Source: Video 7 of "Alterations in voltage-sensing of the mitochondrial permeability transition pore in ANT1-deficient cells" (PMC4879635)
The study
The authors load mitochondria of living cultured cells with calcium, or expose the cells to an oxidant, and test how the adenine nucleotide carrier ANT1 affects the permeability transition. They use human fibroblasts and mouse C2C12 muscle cells.

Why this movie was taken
The file has no descriptive caption. By order of mention in the text it is a control C2C12 cell (scrambled shRNA) given the calcium ionophore calcimycin (2 µM), filmed for comparison with an Ant1 knock-down cell. This is unsure: it could instead be another movie of the set, such as a control human fibroblast given 1 mM H2O2. The glucose condition is not stated. Grey signal is DsRed2 targeted to mitochondria, in widefield epifluorescence with a 60x lens at 34 °C. The methods describe projections of 16 planes, 0.8 µm apart, at 0.1 µm per pixel (field about 51 µm if not rescaled). There is one panel and no printed clock or scale bar; the frame interval is not stated, and experiments ran up to 4 h.

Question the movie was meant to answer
Does the shape or width of the mitochondria change during treatment, and if so, when and where in the cell?

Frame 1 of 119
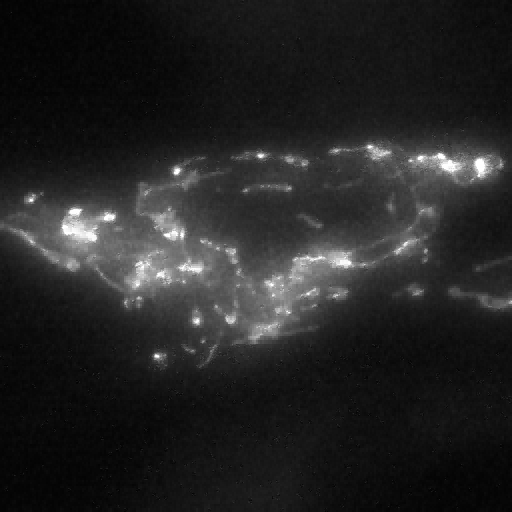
The mitochondria of one cell are the system here, probably in a C2C12 myoblast, and DsRed2 in their matrix outlines each inner compartment. Normally the inner membrane holds a steep voltage that drives ATP synthesis and calcium uptake, ANT1 exchanges matrix ATP for cytosolic ADP, and fusion, fission and transport keep reshaping the network. If the treatment is calcimycin, it will carry calcium across the cell's membranes and overload the matrix. From other work, overload together with falling voltage opens the permeability transition pore, and small solutes and water then enter and swell the matrix. DsRed2 is too large for the pore, so swelling should turn thin threads into wider, rounded bodies, while loss of signal could suggest membrane rupture.

At this point many mitochondria are still slender: threads skirt the dark oval that is probably the nucleus, short rods lie over or under it, and a long filament follows the cell edge. Their width is near the optical limit, so there is no clear swelling in them. The population is mixed, though, with separate round bodies and dense clusters toward both ends of the cell. These may be crowded or fragmented mitochondria, and the haze around them is probably out-of-focus signal. One frame cannot tell whether treatment has begun.

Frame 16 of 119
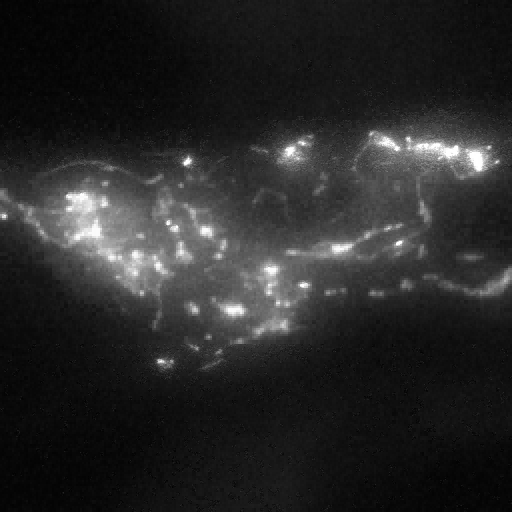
The mitochondrial network is still being actively transported and remodelled, and I see no cell-wide swelling. A thin filament appears beneath the crowded end of the cell at frames 8–9, first bent and then straighter, while another comes to arch along that end's upper edge. Motors probably pull these organelles along microtubules, which would mean that ATP is still available. Many threads, including the pair below the dark oval, stay narrow, so their matrix has not visibly expanded.

One short thread at the lower margin curls into a ring about 1.4 µm across by frames 4–5, is still a ring at frame 8, and has opened into a straight rod by frame 12. Mitochondria can take ring-like forms when uncoupled (PMC5762872), but this reversal while its neighbours stay thread-like suggests local bending or a brief local disturbance, not irreversible collapse.

Changes differ by place. Rods along the oval's upper margin gather into a compact bright cluster by about frame 11, and mitochondria near the crowded end become more separate and punctate, perhaps through fission, although crowding and focus could contribute. Mitochondria also spread into the oval from the crowded end, so its identity as the nucleus is less secure; they could be passing over or under it, or the nucleus may have shifted.

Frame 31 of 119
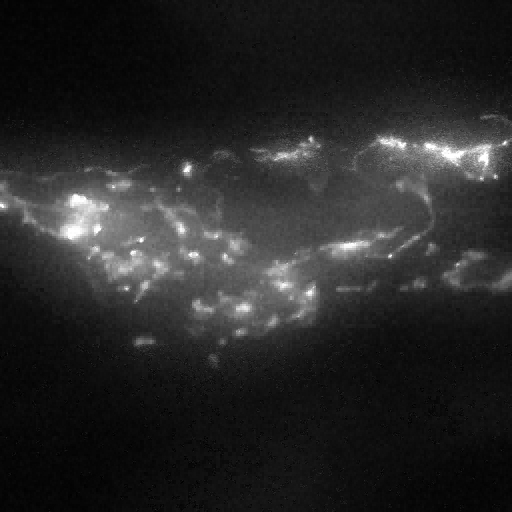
The network is still remodelling in both directions, with no sustained, cell-wide swelling: thread width, about 0.5 µm and near the optical limit, is the same at frame 30 as at the start. Between the crowded end and the oval, separate bodies give way to a branched, thread-like array by about frames 19–23, which persists in altered form. Fusion or alignment along microtubules could each produce this, and fluorescence alone cannot show whether the matrices joined. The compact cluster on the oval's upper margin stretches back into a rod-like array, so that earlier gathering was reversible and not a lasting collapse.

At the far side of the oval, a thread lengthens into a slender arc, while the filament beneath the crowded end stays narrow through frame 29, then looks shorter and tilted. By frame 31 bodies in the lower cell look broader and a peripheral filament looks looped, but the whole image is softer there, so defocus could mimic early swelling.

From frame 29 the whole array begins to slide steadily toward the far end, by roughly 1–1.5 µm in three frames, all regions moving the same way. Movement of the dish or stage could do this, and so could slow movement of the cell. The organelles themselves still keep their thread shapes as they are carried.

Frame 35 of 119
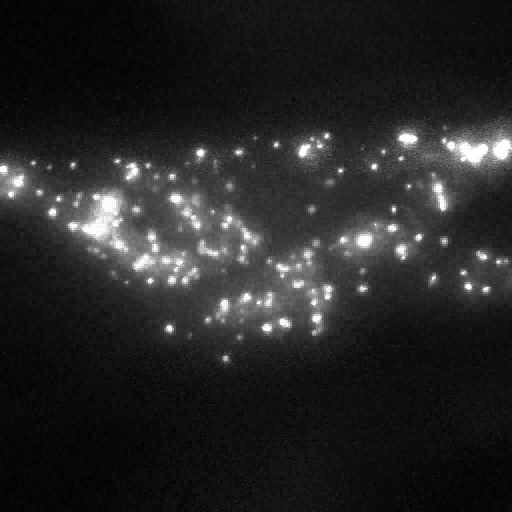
The mitochondria fragment and round up across the whole cell within about two frame intervals, the first sustained, cell-wide change. Threads are intact at frame 32, as narrow as before. By frame 33 the filament along the crowded end's edge and the arch above the oval are breaking into short pieces, while the arc at the oval's far side gathers its matrix into a bright bulb with a thin tail; the rod array below the oval is still elongated. By frame 34 nearly all are separate round bodies, often in rows that mark the former threads.

This near-synchrony suggests a shared signal, probably calcium flooding the cytosol and matrix if calcimycin was added. The rows suggest that long threads divide or bead apart; in other cells a calcium ionophore raises the rate of Drp1-mediated fission (PMC4755738). The bulb suggests that some threads also shorten into a sphere, as uncoupled mitochondria do even without Drp1 and without matrix swelling (PMC5762872). These bodies therefore do not prove pore opening. They remain bright, so widespread inner-membrane rupture is unlikely.

From frame 34 to 35 the bodies keep almost the same spacing while the whole array slides on by about 0.3 µm, so independent transport appears to have stopped, perhaps because calcium rises or ATP falls. The broader bodies at frame 31 were probably defocused, since thread width was normal again at frame 32.

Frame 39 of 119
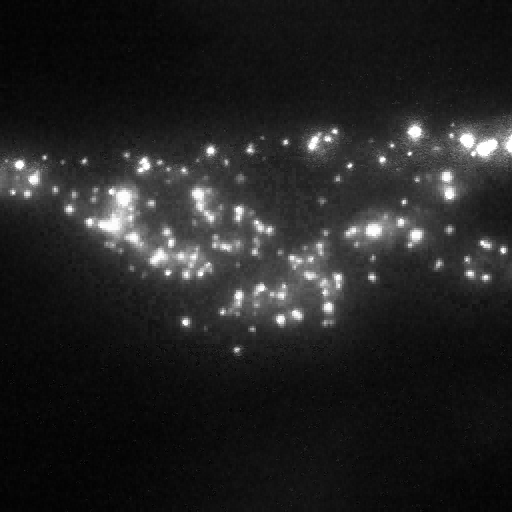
The mitochondria complete their rounding over this interval, and then the fragmented state simply holds. The last rod, near the cell's far end, is still elongated at frame 36 but is two round bodies by frame 37; an oblong body at the nearby cell edge is round by frame 36, and the bright mass beside it resolves into separate large bodies. These stragglers suggest that the same trigger reached the whole cell but took slightly longer to act on some mitochondria.

Most bodies keep their neighbours and show no clear further widening or re-fusion, unlike the constant reshaping before. Transport and fusion have probably stalled, as expected if voltage or ATP has fallen, though this marker reports neither. Bright, compact DsRed2 argues against widespread matrix rupture.

The whole array shifts, partly perhaps through stage drift, but its ends also draw a few percent closer together. The cell itself is therefore probably shortening slightly, possibly through calcium-driven actomyosin contraction or weakened adhesion.

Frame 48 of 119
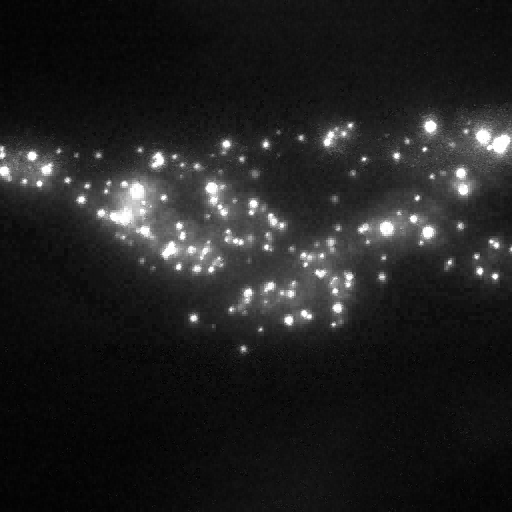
The mitochondria remain fragmented and inert, so the rapid transition has left a stable state rather than a transient fission burst. Individual bodies can be followed through the whole interval, in the same rows and pairs, with none clearly dividing, fusing or travelling independently. Small isolated spheres keep an apparent width of about 0.5 µm, close to the optical limit, so there is no progressive widening; some beaded rows separate into distinct spheres, which better focus could explain. Any swelling was therefore probably completed with the rounding, or lies below what this resolution can show. Stalled motors and fusion would fit lost voltage or ATP, but neither is measured.

The cell turns by about one degree and also deforms gently, carrying its mitochondria passively: those along the upper edge slide about 1.5 µm, if the field is 51 µm, and those in the lower cell about 0.9 µm, so stage drift cannot be the whole cause. The ends no longer approach one another, so the slight shortening I inferred earlier did not continue.

The haze between bodies fades over most of the cell by about frame 43, by some 15–25%, and strengthens only beside the dense cluster at the crowded end. The isolated spheres keep their brightness. Matrix DsRed2 is therefore not visibly spreading into the cytosol; better focus probably explains most of the clearing.

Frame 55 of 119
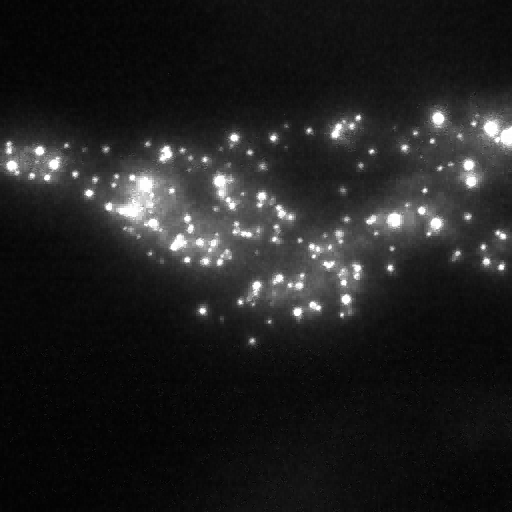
The mitochondria stay in the same arrested, fragmented state, and nothing in this interval points to recovery or to a second stage of injury. Individual bodies can be matched one to one, including the beaded row beside the dark oval and the clusters in the lower cell, and I see no clear division, re-fusion, independent travel or sustained widening. The transition therefore looks complete, which fits lasting loss of the voltage or ATP that fusion and transport need, though this marker measures neither.

The whole array shifts by about 1 µm, if the field is 51 µm, and turns very slightly with almost no change in internal spacing. Stage drift or slow movement of the cell could both do this; the uneven sliding I described before does not continue as obvious deformation.

Haze among the bodies looks a little stronger by frame 55, but the bodies stay bright and compact. Slight defocus is therefore likelier than widespread DsRed2 release, although minor leakage cannot be excluded.

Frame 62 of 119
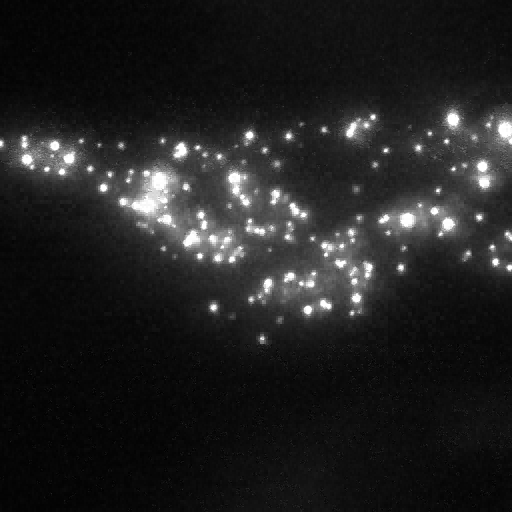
The mitochondria remain arrested as separate round bodies, and the cell's main visible change is that it carries them along together. The beaded row beside the dark oval, the tight clusters and the isolated outlying bodies all keep their members and neighbours. None clearly divides, re-fuses, widens or travels alone, so neither recovery nor a second wave of swelling is visible, which fits lasting loss of voltage or ATP.

The array shifts by roughly 1.3 µm, if the field is 51 µm, and turns by about one degree, in the same sense as between frames 39 and 48, so upper mitochondria move farther than lower ones. Drift alone would not turn the cell; it is perhaps pivoting on weakened adhesions. This time the turn is almost rigid, and only the lower group at the far end lags, by a few tenths of a micrometre, suggesting minor local deformation.

A few bodies at the lower margin and in the oval look fainter and softer, probably from defocus, while most stay bright and compact, so widespread DsRed2 release remains unlikely.

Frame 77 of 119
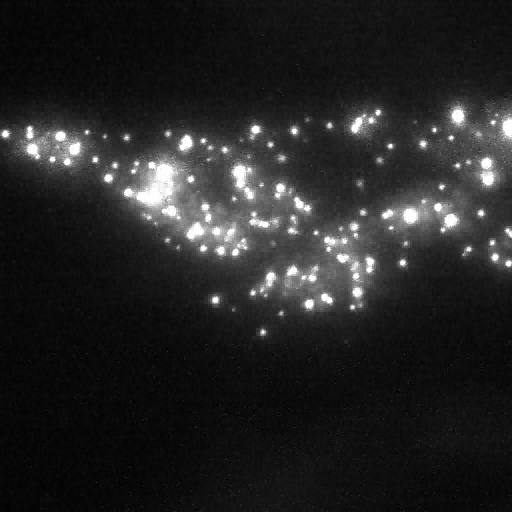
The mitochondria remain arrested as separate round bodies, so neither recovery nor a second swelling phase has appeared. The beaded rows, paired bodies and outlying spheres keep the same neighbours, with no clear division, re-fusion, independent travel or progressive widening. Their persistence still fits lasting loss of voltage or ATP, though DsRed2 reports neither.

The cell carries this array as an almost rigid unit, turning by a further degree or so in the same sense as before. The narrow end of the cell moves about 1.1 µm, if the field is 51 µm, but the opposite end only about half as far, so simple drift cannot explain it. Continued slow pivoting on unevenly held adhesions is possible. The lower group at the far end still lags by about 0.5 µm, and the array is about half a percent shorter along the cell, so slight contraction probably continues.

The DsRed2 signal begins to rise as a whole: most isolated spheres brighten by several percent and the haze between them rises too. In the densest cluster, where the display is already saturated, two bright masses therefore blend, which need not mean fusion. Leakage should dim some spheres as it brightens the haze, and no such dimming is seen, so release of DsRed2 is not supported.

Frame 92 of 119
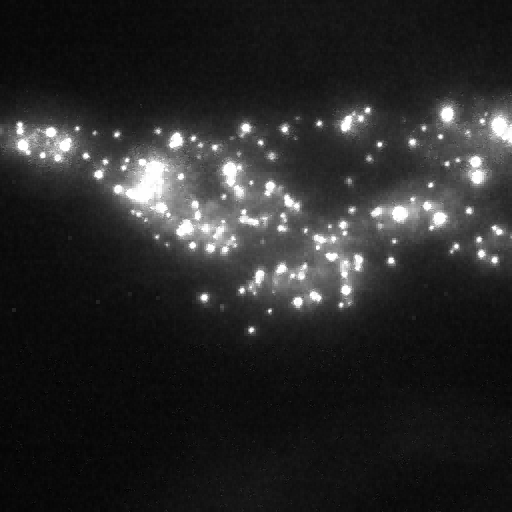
The mitochondria remain arrested as separate round bodies, so the collapse of the network still shows neither recovery nor a second phase. The beaded rows, pairs and isolated spheres can be matched one to one, and none clearly divides, re-fuses, widens or travels independently. That fits lasting loss of voltage or ATP, although DsRed2 reports neither.

The cell carries the array about 1 µm, if the field is 51 µm, mostly as a uniform shift with less than half a degree of turning. Stage drift could explain most of this, so evidence for active pivoting is weaker here than before. The lower group at the far end moves roughly 0.25 µm farther than its surroundings, toward the cell's middle; that margin is probably retracting slightly, perhaps as adhesions weaken.

Haze strengthens by about 5–15% in the densest cluster, among the lower bodies and in the dark oval, but the isolated spheres also brighten slightly and keep their width, and the background outside the cell rises as well. Defocus would broaden the spheres and leakage would tend to dim them. A general gain in signal, from the reporter, illumination or display, therefore explains the haze better, and nothing points to widespread inner-membrane rupture.

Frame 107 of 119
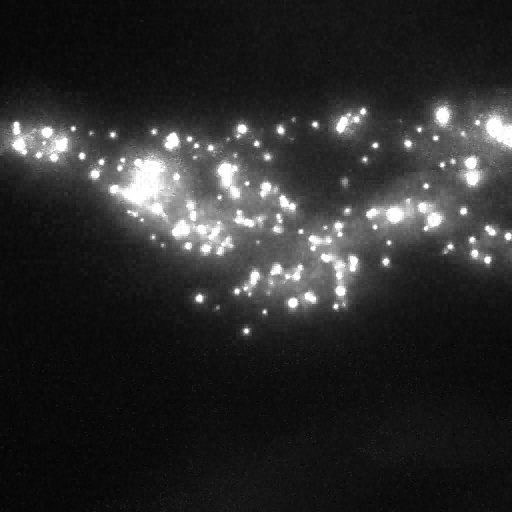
The mitochondria remain arrested as separate round bodies, with no recovery and no second wave of swelling. Beaded rows, the pair near the far edge and outlying spheres keep their neighbours, and none clearly divides, fuses or travels alone.

The array shifts by only about 0.5 µm, if the field is 51 µm, with little turning, so drift could explain most of it. The lower group at the far end again moves farther, by roughly 0.2 µm toward the cell's middle, which supports slow local retraction of that margin.

The haze within the cell strengthens by a further 10–20%, and by about as much over the dark oval, which is probably the nucleus and should exclude tetrameric DsRed2. Signal there is therefore more likely out-of-focus light from mitochondria above and below it. The isolated spheres stay compact and do not dim; most are slightly brighter. The pattern fits a general rise in signal, perhaps from the reporter, the illumination or a slightly thicker cell, better than loss of DsRed2 from the matrix. A small leak from mitochondria hidden in the saturated clusters cannot be excluded, but widespread inner-membrane rupture is still unlikely.

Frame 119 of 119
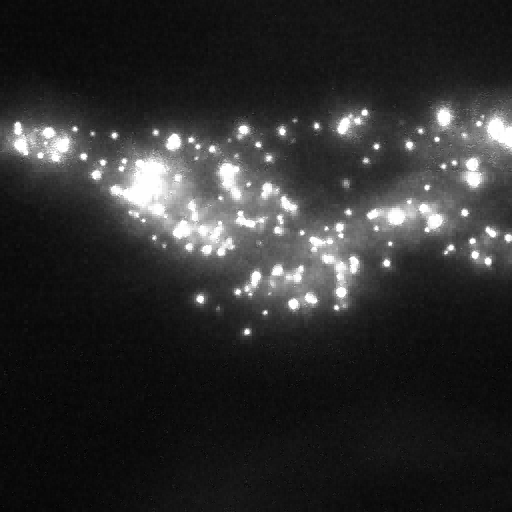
The mitochondria end the movie still arrested as separate round bodies, with no recovery and no second stage of swelling. Rows, pairs and isolated spheres all match one to one with the previous frame, and none clearly divides, fuses, widens or travels alone. The array shifts by less than 0.2 µm, if the field is 51 µm, and the lower group at the far end now moves with its surroundings, so the slow retraction I inferred there does not visibly continue.

Haze through the mitochondria-rich cytoplasm strengthens slightly again while isolated spheres stay compact. Since frame 62 the haze has risen by about 40–75%, depending on the region, but the isolated spheres have also gained roughly a third in signal, including dim ones below display saturation. DsRed2 is therefore still held in these matrices, and a general rise in signal is likelier than leakage, which could hide only in the saturated clusters.

The movie's answer is therefore one abrupt, cell-wide change from threads to spheres, mostly at frames 32–34 and finished by about 37, which then persists. This suggests lasting calcium or energetic failure if calcimycin was used, but shape alone does not prove pore opening.

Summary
Mitochondria in a healthy cell use inner-membrane voltage to make ATP and take up calcium, while motors, fusion and fission keep reshaping them. Here matrix DsRed2 shows a mixed population of slender threads, rods and round bodies that is actively remodelled through frames 1–32. A cluster near the dark oval, probably the nucleus, gathers by frame 11 and later stretches out again, and one thread closes into a ring and has re-opened by frame 12, so early changes are reversible. From frame 29 the whole array starts to slide. Between frames 32 and 34 nearly all threads break or collapse into separate spheres, often in rows marking their former course, and the last rod rounds by frame 37. If calcimycin was used, calcium overload is the probable trigger.

From frame 37 to 119 I see no clear fission, re-fusion or independent travel, which fits lasting loss of voltage or ATP, though neither is measured. The cell carries the spheres along as it shifts, turns by two to three degrees and shortens by about 2%. Isolated spheres keep or gain brightness, so widespread inner-membrane rupture is unlikely. The frame interval is unknown, so these times cannot be converted to minutes.

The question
Mitochondrial shape changes clearly: threads become spheres once, abruptly and irreversibly within this recording. Frames 32–34 show most of the change and frames 36–37 its completion. It occurs across the whole cell, with the last rod near the far end.

Width changes much less clearly. Threads stay about 0.5 µm wide, near the optical limit, up to frame 32, with no swelling beforehand. Many small spheres are no wider than those threads; only the larger ones are, and a tube that rounds up widens without gaining volume. Isolated spheres then hold their width to within about 5% through frame 119. Saturation and haze prevent a secure volume estimate. The movie therefore does not prove pore opening, and without the Ant1 knock-down cell or confirmed treatment it cannot show ANT1's role.

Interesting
First, the collapse is nearly synchronous but has stragglers (frames 33–37). A shared cytosolic signal could meet local thresholds set by voltage or calcium load. Synchrony is not universal: in another cell of the set, mitochondria in a thin process bead by frame 56 and those in the cell body round only at about frames 66–70. Rows of spheres suggest division, while a thread drawing into a bulb (frame 33) suggests shortening, which uncoupled mitochondria do without Drp1 or swelling (PMC5762872). I am confident of the timing but not of the cause. Faster imaging of calcium and voltage with DsRed2, with and without Drp1 or cyclophilin D inhibition, could separate these routes from pore-driven swelling.

Second, sphere size varies widely, from near the optical limit to apparently more than 1 µm. Large spheres could come from long threads, from greater swelling or from unresolved clusters. I am moderately sure the differences are real, although saturation exaggerates them. Unsaturated super-resolution or electron microscopy, following each thread into its spheres, would compare volumes.

Third, the haze first fades by about frame 43 and then strengthens, by 40–75% between frames 62 and 119. Isolated spheres brighten by roughly a third over the same frames, and the background outside the cell rises too. This looks more like a general gain in signal than like DsRed2 leaking out of the matrix, though leaks within saturated clusters would be hidden. Raw intensities, an unlabelled control and a second matrix protein would test this.

